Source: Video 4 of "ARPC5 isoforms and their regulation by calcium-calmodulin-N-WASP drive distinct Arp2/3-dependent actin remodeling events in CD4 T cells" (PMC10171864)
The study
The authors activate human CD4 T cells in different ways, film actin in the nucleus and in the cytoplasm, and test which forms and regulators of the Arp2/3 actin-nucleating complex are involved.

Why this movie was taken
It is part of the opening experiments testing an Arp2/3 inhibitor. Jurkat CD4 T cells stably expressing nuclear lifeact-GFP, an F-actin reporter (grey), were pretreated for 30 min with the inhibitor CK869 and dropped onto a glass-bottom dish coated with anti-CD3 and anti-CD28 antibodies, which stimulate the T cell receptor. The reporter is nuclear but also carries an export signal, so it labels cytoplasmic F-actin too. Solvent (DMSO)-treated cells were filmed separately as the control. Single panel, live spinning-disk confocal, one image every 30 s; the printed clock runs from 06:30 to 19:00 (read as min:s; what its zero marks is not stated). Whether frames are single planes or projections is not stated. Scale bar 5 µm.

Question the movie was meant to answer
With CK869 present, what happens to F-actin in the nucleus and at the cell periphery, and to cell shape, when a T cell lands on a stimulatory surface?

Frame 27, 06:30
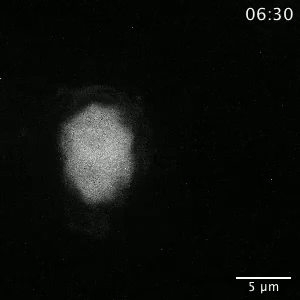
A T cell reads a stimulatory surface through its T cell receptor and CD28, and normally answers by remodelling actin in two compartments. Work in other T cell preparations shows that receptor signalling through WAVE and WASP-family proteins switches on Arp2/3 at the contact, where branched actin pushes out a lamellipodium and builds a peripheral F-actin ring as the cell flattens. Activation also triggers a brief burst of filaments inside the nucleus. CK869 binds Arp2/3 and blocks branching, although complexes carrying the Arp3B isoform escape it (PMC11316031), so this Jurkat cell tests which responses depend on Arp2/3; formins can still assemble unbranched filaments.

The cell has only just arrived: this field was empty at 06:00, so it reached the imaged level at most 30 s ago. The nucleus, about 7 by 9 µm, holds most of the nuclear lifeact-GFP as an even haze with no resolvable filaments, which fits mostly unbound reporter or reporter on monomeric actin. The cytoplasm carries only a faint signal: a thin arc beyond one end of the nucleus, a dim rim along one side and a weak extension at the other end. No bright actin ring surrounds the cell, but at so early a contact none would be expected, so its absence cannot yet be blamed on CK869. Because the reporter is concentrated in the nucleus, weak cortical F-actin could be under-reported.

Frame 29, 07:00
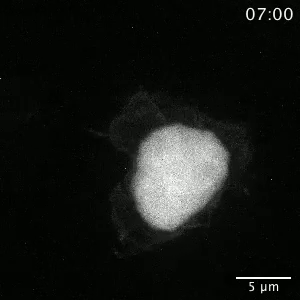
The T cell has probably just settled onto or gripped the antibody-coated glass, within a minute of its arrival, and it now puts out uneven protrusions rather than one continuous lamellipodium. Its nucleus lies about 7.5 µm from its position 30 s earlier, very fast for a crawling Jurkat cell, so rolling or drift of a loosely attached cell is more likely than migration; a stage shift is also possible.

Thin-walled lobes and angular flaps, faintly outlined by lifeact, extend several micrometres beyond the nucleus, and a spike about 2 µm long projects from one lobe. The spike could be a formin-built filopodium or a retraction fibre; the lobes could be blebs or sheets. No dense peripheral F-actin ring is visible, but contact is too young for that to report on CK869.

The nucleus looks larger, brighter and sharper-edged but remains filament-free; better focus or flattening as the cell settles could explain this without nuclear actin assembly. The earlier frame's weak periphery may therefore partly reflect poor focus.

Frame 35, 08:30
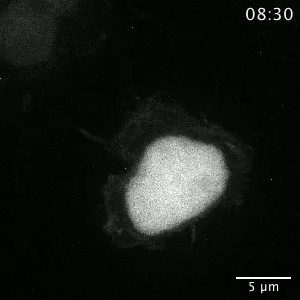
The T cell now holds its position on the antibody-coated glass, which supports firm attachment, and it reshapes its edge without gaining ground: its footprint stays near 130 µm². The smooth-walled lobe gave way to ragged, faintly textured lamella within the first 30 s. The flap at the opposite end pulled in its pointed tip while broadening sideways. Short strands of F-actin lie near the margin, but no continuous dense ring has assembled. That alone does not yet point to CK869, because the DMSO-treated cell filmed separately also has a ragged, ringless edge two minutes after arriving.

The nucleus is the more telling compartment: in that DMSO cell bright filaments already fill it by two minutes, whereas this one, about as old, becomes more angular and slightly indented between the protrusions, probably through cytoskeletal forces, yet shows none. This fits a need for Arp2/3 in the nuclear burst, though it compares one cell with one.

The spike persists, its tip about 1 µm farther out and its visible length nearer 3–4 µm. Outward tip movement favours a growing filopodium, probably formin-built, over a purely passive retraction fibre. Another thin process appears on the opposite side. A second cell, dim and probably still above focus, arrives nearby.

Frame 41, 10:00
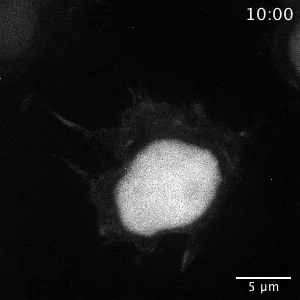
The T cell now advances mainly by spikes, so its outline turns star-shaped instead of spreading as a smooth disc. The long process pushes its tip out by nearly 4 µm in 90 s, at roughly 2.5 µm/min. A second spike grows from the neighbouring flap, the one on the opposite side lengthens and thickens, and shorter ones stud the rest of the margin. This outward growth strengthens the filopodium reading. Formins probably elongate these parallel bundles, perhaps from actin monomer that Arp2/3 would otherwise consume, though the movie cannot identify the nucleator. Spikes alone are not a sign of CK869, since the DMSO cell filmed separately also bore some in its first minute or so; what differs is that they persist here without being overtaken.

Thin lamella follows the spikes outward on one side while the far margin draws in slightly, and the nucleus shifts a little under 1 µm toward the advancing side. F-actin there stays wispy, still without a ring. About 3.5 minutes after arrival this absence starts to count, because the DMSO cell had a continuous band about 3 minutes after arriving, as expected if CK869 restricts branching.

The nucleus rounds on one flank and gains a shallow notch, but forms no visible filaments. A faint, persistent reporter-poor patch inside it is probably a nucleolus.

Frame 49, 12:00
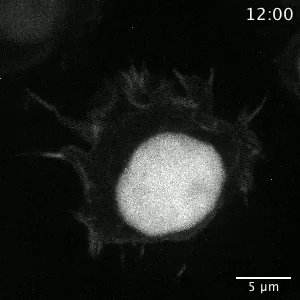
The T cell now spreads in earnest, as lamella fills in between its spikes and widens the footprint from about 147 to 214 µm², so CK869 has not stopped flattening here. The margin advances about 2 µm on two sides but hardly at all beneath the nucleus. The long spike's tip gains another 1.5 µm or so by 11:00 and then stalls, while lamella climbs its base; the neighbouring spike grows about 3 µm, mostly between 11:30 and 12:00.

F-actin gathers along the edge as spikes, fans and short arcs, leaving a dimmer zone around the nucleus. This resembles a broken version of the peripheral ring. Concave margins between spikes suggest a contractile edge held at adhesive points, probably formin-built bundles with myosin, though residual Arp2/3 activity could contribute. The lower process loses its visible shaft, leaving an isolated segment, perhaps a retraction fibre.

The nucleus loses its notch and rounds to a slightly larger profile, consistent with flattening, without resolvable filaments.

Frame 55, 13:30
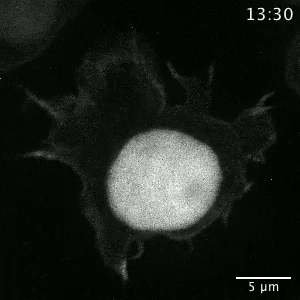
The T cell now spreads through separate lobes, each advancing on its own, instead of along one joined front. A broad lobe beside the nucleus pushes out about 2 µm, mostly within the first minute. Its scattered spikes give way to a curved F-actin band around a dimmer centre, while a deep cleft still divides it from the neighbouring flap. Each lobe is thus organised like a piece of the missing ring. Such a broad band could come from Arp2/3 escaping CK869 or from formin-built filaments, which this movie cannot distinguish.

Lamella fills roughly 3–4 µm between the two long spikes, whose tips hardly move, so they probably act as anchored guides. The opposite corner lengthens into a tapered process with an F-actin-rich tip, as a side spike above it withdraws. A small F-actin loop beside it could be a bent spike or a membrane fold.

The nucleus shifts under 1 µm toward the main advance, still without resolvable filaments; its nucleolus-like patch persists.

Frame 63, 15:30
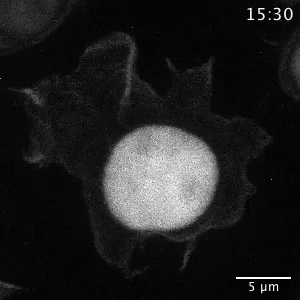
The T cell keeps spreading while reorganising its largest lobe: diffuse F-actin along one flank condenses into a narrow cable that sweeps inward about 2–3.5 µm near its base and middle over two minutes, while its outer end hardly moves. From 14:30 thin lamella occupies the space beyond it, partly filling the cleft. This could be an actin bundle drawn in by myosin and retrograde flow, or a membrane fold thrown up as the flank pulls back. Only that flank gives up its marginal band: F-actin still lines the lobe's tip and, until it narrows near 15:30, much of the opposite flank. The likeness to a local piece of peripheral ring therefore holds for part of the lobe, not all of it.

Between the two long spikes, lamella advances about 2 µm and nearly reaches their tips, leaving short F-actin-rich corners, which supports their role as anchored guides. Opposite, a forked spike detaches visually from its withdrawing flap and fades, more like a retraction fibre by then, while the margin below fills and smooths. A spike under the nucleus lengthens by about 2 µm.

The nucleus stays filament-free; a second reporter-poor patch is probably another nucleolus.

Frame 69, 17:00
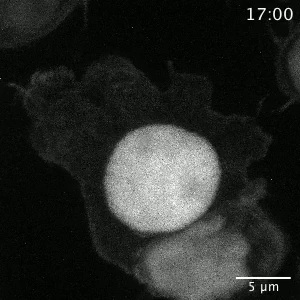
The T cell shifts from net spreading to turnover of its edge. The F-actin cable in the largest lobe thins and largely disappears by 16:30, leaving a few faint curved bands, while the lobe tip draws back about 2 µm. The bundle was therefore transient: cofilin-type disassembly or flattening of a membrane fold could explain its loss. On the outer flank, spiky F-actin-rich corners dissolve as a smoother, rounded lamella takes their place. One of the two long spikes loses its tip and blunts into lamella, so its anchorage was temporary. A thin F-actin arc at the margin opposite the lobe advances slightly by 16:30, yet no continuous ring forms.

Between 16:30 and 17:00 another reporter-expressing T cell arrives against this one, obscuring that margin; so abrupt an arrival suggests drifting or settling rather than crawling. Its blurred, lobed nucleus probably lies above focus. Two other neighbours also show thin processes, so spikes are not unique to this cell. The original nucleus remains filament-free.

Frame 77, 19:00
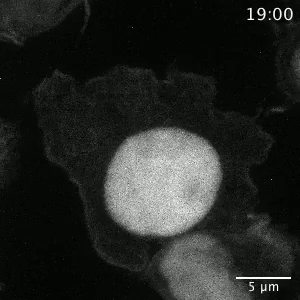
The T cell has reached a broad, roughly stable footprint and now evens out its edge. The largest lobe draws back about 1 µm by 17:30 and then holds, while lamella fills the cleft beside it, so those fronts nearly join by 18:30. The far flank recedes about 1–1.5 µm, and its corner spike persists to 18:00, then is gone by 18:30, probably reabsorbed or detached. A faint, thin F-actin rim outlines parts of the margin, but no dense ring builds, as expected if CK869 restricts branching while formin-built or residual Arp2/3-built actin still supports spreading.

The neighbour partly withdraws: a projection of its nucleus pulls in within 30 s, a dark gap opens, and the first cell's rounded margin reappears. Its F-actin-rich edge still overlaps or abuts the first cell beside the nucleus at 19:00, so the contact narrows without ending.

The original nucleus keeps its size, and its nucleolus-like patch looks clearer. No nuclear filaments were visible at any time in the 12.5 minutes since it arrived. In the DMSO-treated cell filmed separately, filaments fill a similarly bright nucleus within two minutes of arrival and remain for several minutes, so a comparable burst should not have slipped between frames or been hidden by the reporter haze. The absence is consistent with Arp2/3 dependence; finer or out-of-plane filaments could still be missed, and one cell per condition cannot show how often this happens.

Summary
T cell receptor and CD28 engagement normally drives Arp2/3 to build branched actin at the contact edge, while activation also triggers brief filament assembly in the nucleus. With CK869 present, this Jurkat cell attached and flattened, but by an irregular route. It arrived between 06:00, when the field was empty, and 06:30, when only faint cortical F-actin surrounded the nucleus. By 07:00–08:30 the cell held the glass with ragged lobes and a first spike, its footprint steady near 130 µm². Between 08:30 and 12:00 spikes lengthened into a star-shaped outline, probably built by formins. Lamella then filled the gaps between them (12:00–15:30), advancing as separate lobes, and the footprint rose to about 280 µm². One lobe formed an F-actin cable, which swept inward and had largely gone by 16:30. From 17:00 to 19:00 spikes withdrew or merged into lamella, leaving a broad, scalloped footprint with a thin, incomplete F-actin rim. The nucleus rounded and widened but never showed resolvable filaments. CK869 therefore did not abolish spreading here; formin-built actin, Arp2/3 that escapes the drug (Arp3B-containing complexes do, PMC11316031), or both may have powered it.

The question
Set beside the DMSO-treated cell filmed separately, the movie answers this fairly well for one cell. The DMSO cell filled its nucleus with filaments within about two minutes of arriving and kept them for several minutes; this nucleus stayed smooth for 12.5 minutes. The DMSO cell built a continuous, smooth-edged F-actin band by about three minutes, roughly twice as bright relative to its nucleus as the edge here. F-actin in the CK869 cell instead appeared as spikes, fans and short arcs (12:00), then a transient cable (15:30), then a faint rim (19:00), and shape went from compact to spiky to broad and lobed. The edge reached a similar average distance beyond the nucleus, about 4 µm, but nine minutes after arrival rather than about four. This fits Arp2/3 supporting nuclear filaments, the ring and fast, even spreading. It does not prove it: one cell per condition is followed closely, the DMSO cell is partly cut by its field edge, reporter levels may differ, and very fine or out-of-plane filaments could be missed. More cells are needed.

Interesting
1. Spikes preceded lamella, which filled in between them (12:00–15:30). Spikes may act as temporary anchors when branching is weak, as Arp3-depleted fibroblasts spread with numerous filopodia (PMC7882613). I am fairly confident of the order, less of the cause, and spikes are not specific to CK869: the DMSO cell had some soon after arriving and again as its ring broke up. Adding the formin inhibitor SMIFH2, which also affects myosins (PMC8121067), or preferably depleting mDia1 and FMNL1, should then block spreading.

2. The F-actin cable moved inward about 2–3.5 µm over its base and middle as thin lamella occupied the space outside it, then disappeared. It could be a myosin-drawn bundle or a membrane fold; I am unsure which. Imaging a membrane dye, myosin light chain and lifeact together in z-stacks would separate them, and blebbistatin variants stable under illumination would test the need for myosin.

3. The nucleus became rounder and its profile grew from about 58 µm² at 08:30 to 79 µm² at 16:00, then held, without visible filaments. This comes after the early focus change, so focus alone is an unlikely cause. The DMSO nucleus instead stayed near 50 µm² and elongated. The CK869 nucleus probably flattened as the cell spread; swelling is possible. Measuring nuclear height and volume in both treatments, on stimulatory versus non-stimulatory adhesive coatings, would distinguish them.

